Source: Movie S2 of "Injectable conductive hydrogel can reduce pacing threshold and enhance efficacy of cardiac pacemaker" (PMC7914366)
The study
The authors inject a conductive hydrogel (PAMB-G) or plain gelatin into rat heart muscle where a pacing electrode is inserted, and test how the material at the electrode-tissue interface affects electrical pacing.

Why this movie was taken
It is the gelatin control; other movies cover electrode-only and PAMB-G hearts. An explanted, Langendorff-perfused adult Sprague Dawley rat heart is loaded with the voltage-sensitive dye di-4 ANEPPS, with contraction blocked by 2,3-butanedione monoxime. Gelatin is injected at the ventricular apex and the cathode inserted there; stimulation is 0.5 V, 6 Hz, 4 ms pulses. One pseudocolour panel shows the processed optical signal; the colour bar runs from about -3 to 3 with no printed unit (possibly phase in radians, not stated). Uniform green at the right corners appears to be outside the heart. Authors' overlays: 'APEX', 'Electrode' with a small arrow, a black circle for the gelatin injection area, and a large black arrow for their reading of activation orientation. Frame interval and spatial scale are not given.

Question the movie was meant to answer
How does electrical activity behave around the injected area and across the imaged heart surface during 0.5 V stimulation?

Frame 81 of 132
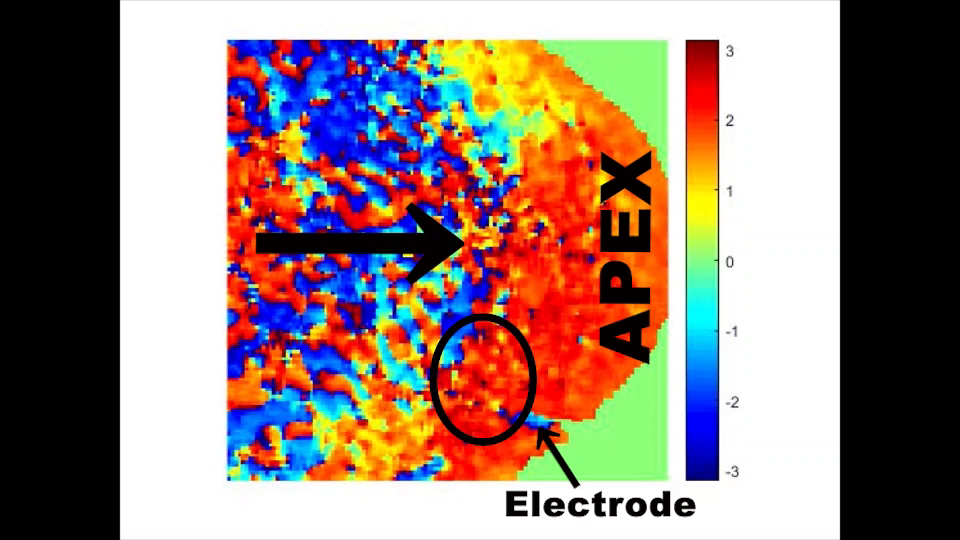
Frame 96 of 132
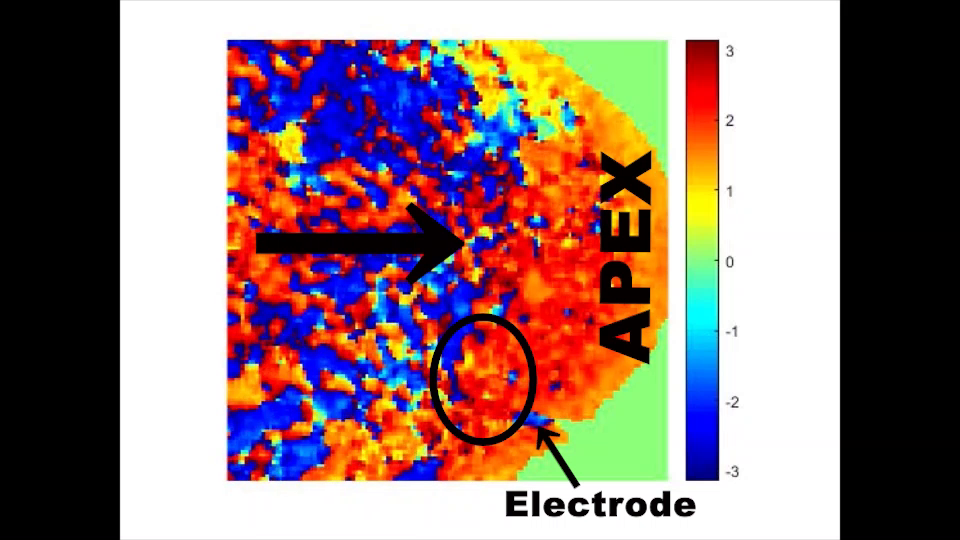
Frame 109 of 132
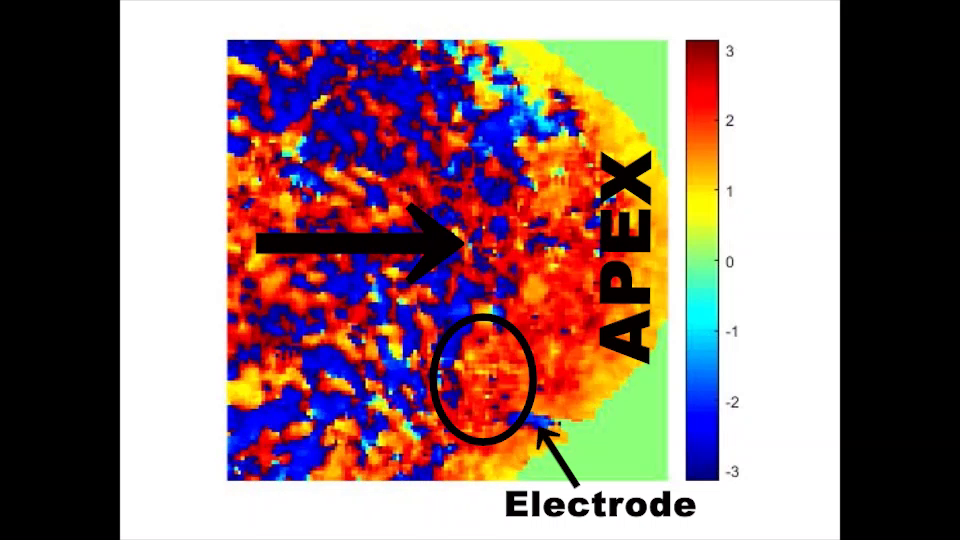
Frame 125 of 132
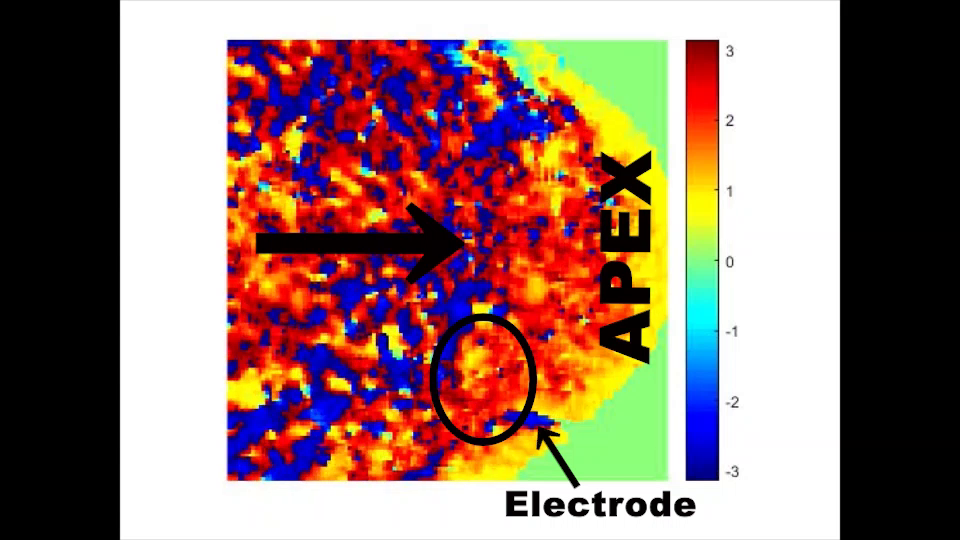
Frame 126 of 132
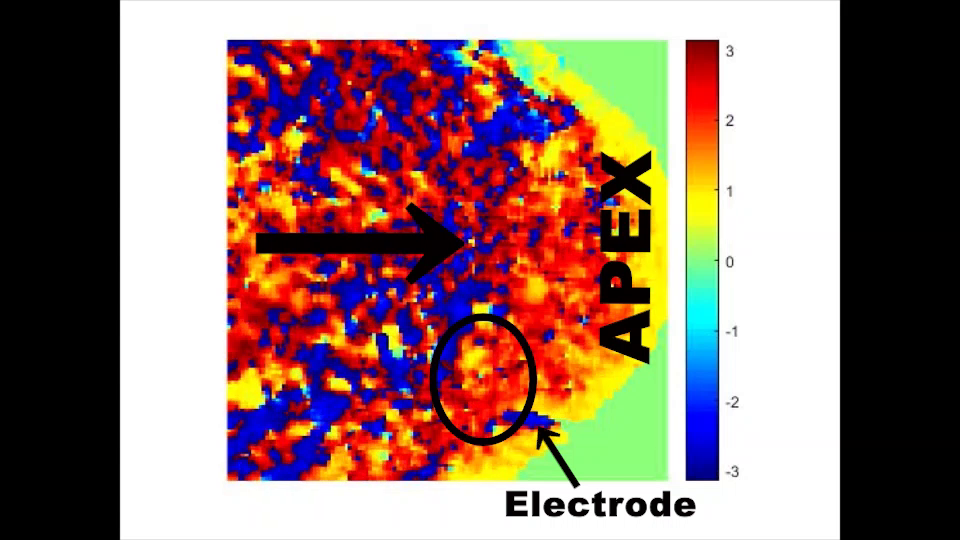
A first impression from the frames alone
The front may end at a phase singularity (a broken wave tip) rather than simply stalling. Seen: on the upper flank the values run continuously from about -2 or -3 through -1 and 0 to 1. Just below, the same basal muscle meets apical muscle near 2-2.5 directly across the ±3 wrap. A path around the end of the 0 contour therefore seems to meet every value once. Established: if the scale is phase, such a winding defines a phase singularity, the signature of a wavebreak or rotor tip. Inference: the beat may have broken against the apex, leaving a free end drifting slowly along the flank, and this could precede re-entry. The notes describe the stall and the wrap border separately but do not join them. Alternatively, the basal half completes a cycle while a low-amplitude apex does not, which forces phase defects onto the border without re-entry. No rotation is seen before the movie ends.

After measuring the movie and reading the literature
Short-lived paired phase defects, not a rotor
In one gelatin-injected rat heart, the edge of the electrical wave on one flank does end at a point where all phases meet, but the point has an opposite twin, does not rotate and vanishes before the movie ends, so it marks a border between muscle that completes the cycle and muscle that does not, and gives no sign of a re-entrant arrhythmia.

When a wave of excitation crosses the heart, each spot runs through one cycle: rest, upstroke, plateau, recovery. Where the front ends inside the tissue, a loop around its end meets every phase once. That point can be a rotor tip, but a border between muscle that completes the cycle and muscle that does not gives one too.

What cannot be tested comes first. Raw signal strength and further beats are missing, so true block and a fading optical signal cannot be separated. I tried with synthetic waves; both gave the same kind of pair.

The winding itself is real, in one beat of one heart. A +1 point is present in 39 of 40 half-pixel resamplings at frame 86, in all 40 at each frame tested from 91 to 111, and in none at 76, 80, 121 or 126. Smooth loops up to 12 pixels in radius wind once at most sampled frames.

It is not a rotor tip. An opposite point accompanies it through one unbroken run of 24 to 36 of the 51 frames named, depending on smoothing, and the pair then disappears. It drifts towards the flank edge without circulating. In synthetic tests a rotor gives one unpaired charge and an intact slow front gives none.

The border is between 322 of 334 upper-base pixels that complete the displayed cycle and 985 apical pixels of which 11 do. Why the apex does not complete it is untested. Partial dips are common away from the tip (283 of 985 apical, 242 of 851 mid-base), which suggests fading or mixed signals. But on the tip path only 9 of 318 pixels show them, and every model pair lasted just 6-10 frames, shorter than observed. Both facts count against my fading account and leave real block open. Late apical activation beyond the clip is also possible.

In the other movies, frames with two or more interior charges during the front are 1 of 34 and 0 of 32, against 51 of 87 here. With one heart each, gelatin cannot be blamed.

The paper reports non-smooth, diminishing conduction after gelatin and Figure 4F-G plots scattered times even without pacing; its representative gelatin ECG stays regular. It does not report the singularities. Figure 4G also gives times to apex that scarcely crosses threshold in the movie. Published phase-mapping work already explains winding without rotation at block lines.

Commitment: a non-rotating defect pair at a complete/incomplete border, about 90%; a truly broken wave within that, about 30%, with the novel reading at 20%; re-entry, about 2%.

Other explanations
1. True conduction block with a passive broken end (about 30%, a subset of the best explanation). For: sharp transition on the tip path (9 of 318 partial returns), pair lasting 24-36 frames, sharp-block model gives a pair. Against: many incomplete cycles well away from the border and inside the base (242 of 851 mid-base pixels), although noise can add these.

2. Wavebreak starting re-entry (about 2%). For: winding exists. Against: no circulation, pair gone by f112-119; the paper reports unchanged rhythm, and its representative gelatin 0.5 V ECG stays regular (Fig 5C; not stated to be this heart). Not tested beyond 126 frames.

3. Noise or decoding artefact for the flank pair (about 5%). Against: survives half-pixel resampling and sigma 3-6. Likely for many basal charges.

4. Late but normal apical activation cut off by the clip. Not excluded: 409 of 985 apical pixels drift downward by the end and the rim reaches about 0.6-1.0.

5. The scale is not phase (about 5%). Its ±3.1 range and wrapping argue against; the paper's passages do not define it.

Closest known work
Nearest, PMC8494009 (opened, passages): phase defect framework; classical detection puts singularities on conduction block lines, often several, and at the point where a front meets a block line. Same: non-rotating front ends flagged as singularities. Differs: simulations and rabbit ventricular tachycardia.

PMC13705599 (opened, passages): wavefront endpoints on block lines appear as spurious rotational drivers; phase noise gives false positives; includes rat ventricular fibrillation. Differs: fibrillation, activation-time phase.

PMC7914366, the source (opened): non-smooth, diminishing conduction after gelatin.

PMC7034916 (search listing only): epicardial wavebreaks in cooled rabbit hearts.

Left as new: only that one such pair occurs during one apparently sinus beat near a gelatin injection.

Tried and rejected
Raw unsmoothed charge counts: totals of + and - strongly unequal (e.g. 87 vs 457), a wrap/rounding error. Pair as pure noise: rejected by resampling. Lone rotor tip: rejected by the partner and disappearance. My first claim that a graded fade is shown at the tip: withdrawn, because single-pixel classes there do not show it and the sharp-block control gives the same pair. 'Apex at noise level': not supported, apical frame-to-frame jitter is low, though a weak coherent signal remains possible. The fade model of a check gave a clean pair in 11 of 12 settings at one of four sampled times, and (1,0) in the other.

